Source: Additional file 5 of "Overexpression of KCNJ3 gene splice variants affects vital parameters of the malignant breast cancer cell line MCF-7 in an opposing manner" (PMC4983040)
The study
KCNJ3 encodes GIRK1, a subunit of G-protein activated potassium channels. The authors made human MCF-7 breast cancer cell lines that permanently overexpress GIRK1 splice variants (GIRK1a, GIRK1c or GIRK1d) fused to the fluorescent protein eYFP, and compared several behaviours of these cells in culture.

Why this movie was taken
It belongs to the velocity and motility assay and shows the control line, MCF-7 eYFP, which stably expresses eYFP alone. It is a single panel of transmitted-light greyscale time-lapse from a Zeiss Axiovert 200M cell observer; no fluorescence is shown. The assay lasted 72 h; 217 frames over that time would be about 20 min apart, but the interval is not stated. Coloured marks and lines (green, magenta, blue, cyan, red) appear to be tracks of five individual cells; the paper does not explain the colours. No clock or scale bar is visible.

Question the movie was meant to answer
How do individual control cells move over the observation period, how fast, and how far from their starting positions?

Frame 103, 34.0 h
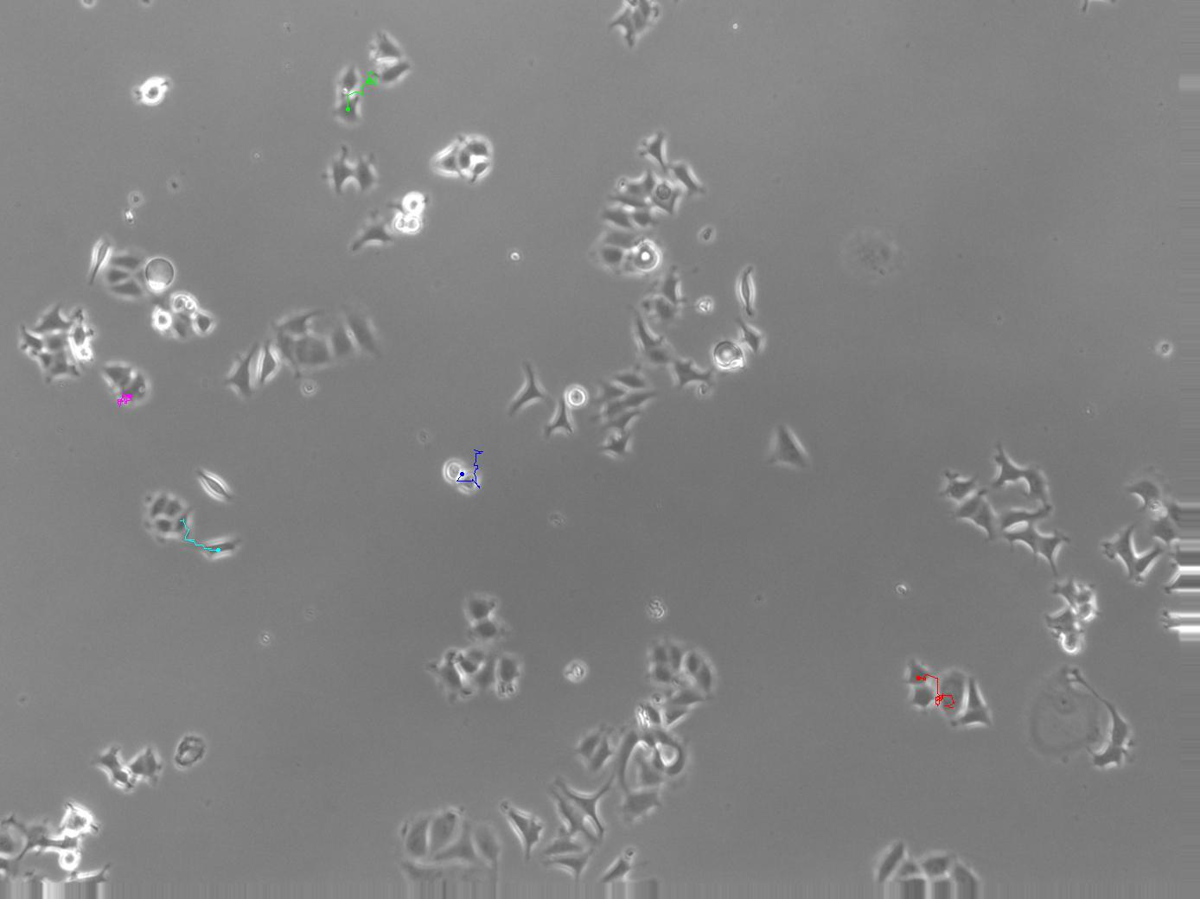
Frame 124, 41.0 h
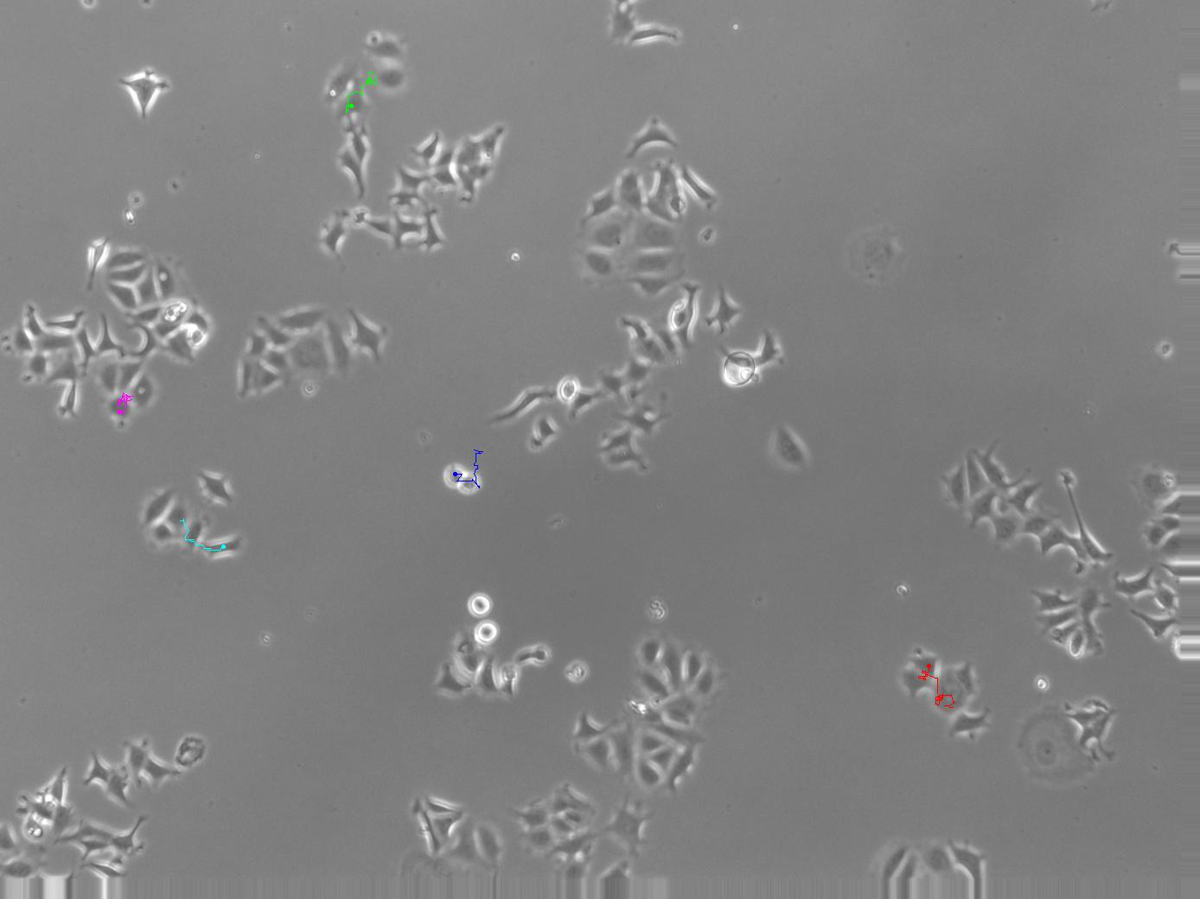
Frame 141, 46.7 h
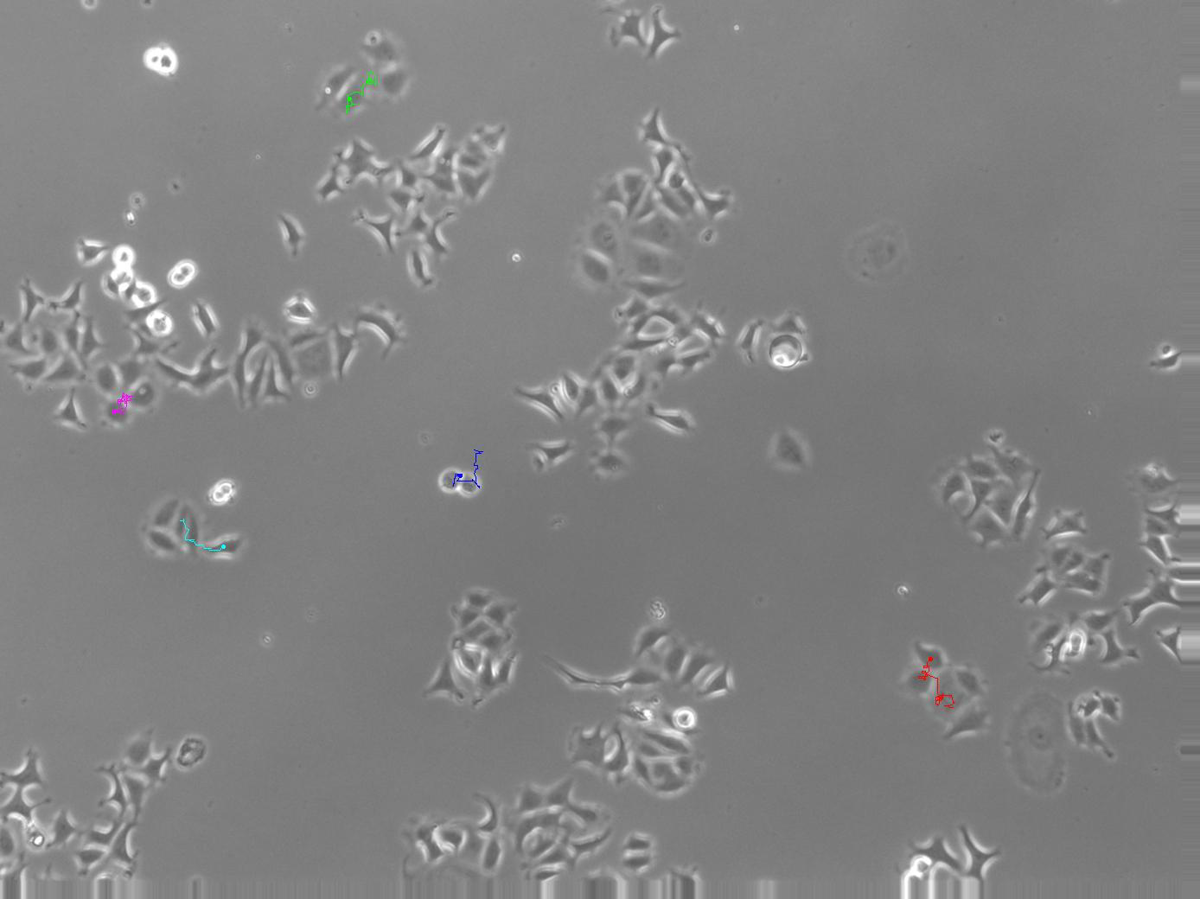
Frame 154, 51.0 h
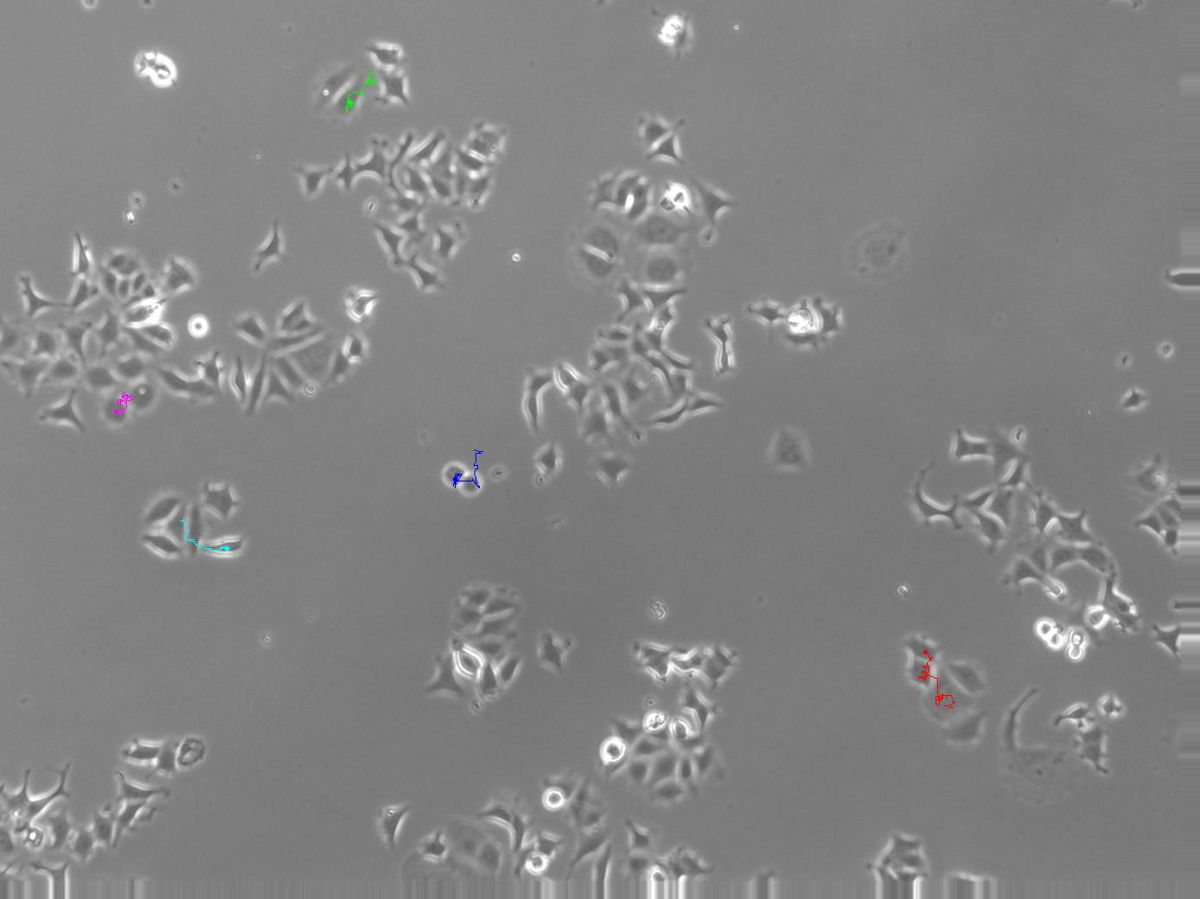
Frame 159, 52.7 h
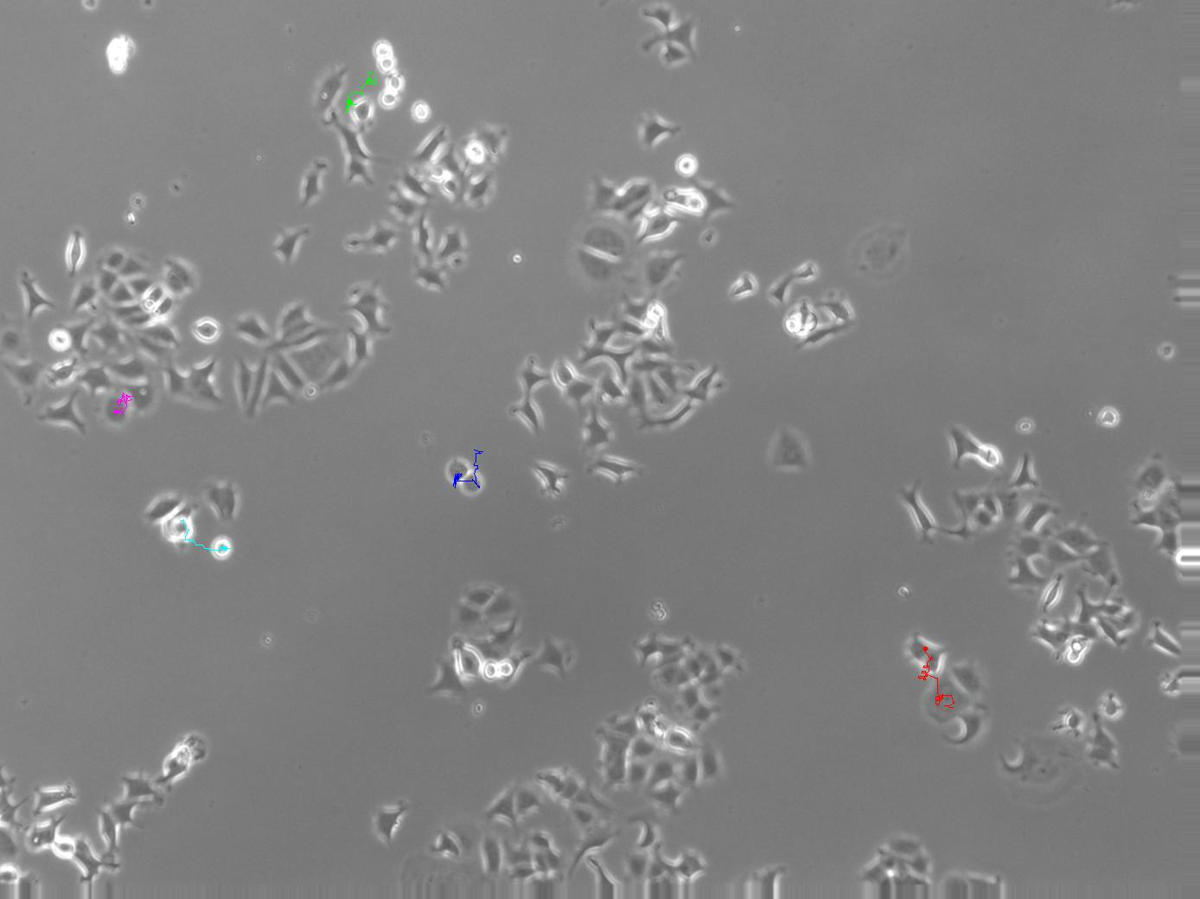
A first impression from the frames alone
A cleaved doublet stays round and swivels for about 40 h, yet remains at one spot. Seen: a well-spread angular cell rounds, cleaves near 31.7 h, and its two bodies stay refractile, touching and unspread to 72 h. The doublet axis turns between frames (compare 59.3, 63.7, 67.7 and 69.3 h), but the pair stays within about a cell length. Other round cells move several cell lengths within an hour, and one passes right beside it at 54.7 h. Inference: the pair lacks broad adhesion but is probably tethered at a small point, perhaps by a retraction fibre, and held together by its junction. Alternatives are death in place, cytokinesis without abscission, or lost integrin signalling after mitosis. Failure to respread without detachment is unusual here, since most daughters flatten within about two hours.

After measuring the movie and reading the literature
Divided cell pair stays round, hinged on one
After one control breast cancer cell divided, its two daughters stayed round and touching for about 37 hours; one stayed at a single spot while the other swung around it, but whether they were alive and what held them is not known.

No viability, bridge or adhesion marker exists in this movie, so cause and mechanism are untested; what follows separates the seen from the inferred.

A lone control MCF-7 cell (blue track) rounds at 30 h and cleaves at 31.3-31.7 h. Its daughters spend about two hours in uneven, partly flattened shapes, round up together at 34.7 h, and remain two touching balls to 72 h. This is one pair of 17 clear cleavages examined. In the other 16 the visible daughters flatten within about 3.3 h. That count is by eye and covers a sample, and a few bilobed round bodies of unclear history also persist for hours, so the pair is uncommon in the sample but not shown to be unique.

The pair does not swivel as a unit. One daughter hardly moves (SD about 1.3 px, largest excursion 4 px), while its sister moves up to 29 px from its usual place. Swinging comes in bouts: little until 43 h, some at 43-49 h, almost none at 49-59 h, then frequent large swings. Debris never shifts more than 1 px per frame, so drift is not the cause.

The simplest reading is that one daughter keeps a small contact with the plate and holds its unattached sister by a junction or an uncut bridge. Neither contact is resolved. Death in place is a serious rival: the bodies swell and dim after about 42 h while debris contrast stays constant, they never divide again, and for ten hours they look almost frozen. Later outline changes and partial re-brightening speak against early death but do not prove life. The one test of medium movement found no positive relation with the swings, and is weak.

Long rounding can be reversible: one GIRK1a cell stays round for about 43 h, becomes bilobed, then flattens as about four cells, though it stayed far brighter than this pair. The hinged doublet was not found in that movie (0 of 1). The cell said to float past at 54.7 h was a spread cell rounding up and leaving.

The passages of the paper read do not mention the behaviour, nor do the supplement or Supplementary Fig. 4. Fig. 8a very probably plots this cell, since all five endpoints agree with the movie tracks. Swinging of a rounded cell may therefore be counted as motility there; the size of that effect was not measured.

The nearest known result is bilobed, unseparated doublets in suspension; daughters failing to settle after division is also published. This is a single instance of a known kind.

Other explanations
1. Death in place with passive rocking, about 40%. For: swelling and dimming at 42-50 h, no respreading, no second division, B's interior correlation at frames 149-178 (0.96) within the range of inert-looking round objects (0.94-0.99). Against: no gross fragmentation; outline changes at frames 188, 191-192, 204 and partial re-brightening. Correlation falls to 0.86 (B) and 0.81 (A) at frames 178-217, but rotation alone would lower it. Not excluded; rounding followed by later death would combine it with the best explanation.
2. Cytokinesis without abscission holding the pair: compatible with both of the above, cannot be told from an ordinary junction. Untested.
3. Medium movement drives the swings: step sizes of one neighbouring round cell over frames 166-217 do not rise with the doublet's axis changes (Spearman -0.27, p = 0.08, n = 44). One comparator; undecided.
4. Cell-generated motion at 59-72 h, when outlines also change: undecided.
5. Replacement by floating cells, drift or track overlay: excluded by frame-by-frame viewing, debris tracking and in-filling of blue pixels.
6. Specific loss of integrin signalling: no data.

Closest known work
Nearest: PMC6702736 (opened, passages). Mitotic fibroblasts in suspension stay bilobed, one throughout a 25-h period, with septin at the intercellular bridge; some separate after re-adhesion. Same: long-lived round doublet after cleavage. Differs: imposed suspension, fibroblasts, markers. What is left as new: only that one such pair arose spontaneously on a culture surface and swung about one fixed daughter.

PMC8124513 (opened, passages): in C33a and SW620 most floating cells arise during or just after division; one or both daughters may fail to settle and floaters can reattach. It says MCF-7 seem much less likely to release cells that settle and form colonies. Differs: daughters float away.

PMC7614879 (opened, passages): respreading along retraction fibres and asymmetric daughter respreading under oncogenic Ras in MCF10A. Differs: short time scale, induced.

PMC10104879 and PMC10165398: titles and abstract openings only, on mitotic adhesion and rounding after partial adhesion loss.

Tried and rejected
Whole-doublet moments for axis angle: disturbed by neighbours and overlay, replaced by a two-circle fit. Automatic search for persistent round objects in both movies: many hits were debris, ghosts or spread cells when viewed, so no prevalence is drawn from it. Automatic division detector: 234 events, but many were debris, vacuole-like bodies or moving cells, so only 14 clear cleavages in a sample of 45 were used. Texture correlation as a life test: confounded by rotation. Swing versus medium movement: no positive relation, weak. Matching Fig. 7a cell #03: times differ by 2-3 h. Wound-healing movies not opened; confluent layers and a 1-h interval suit the question poorly.

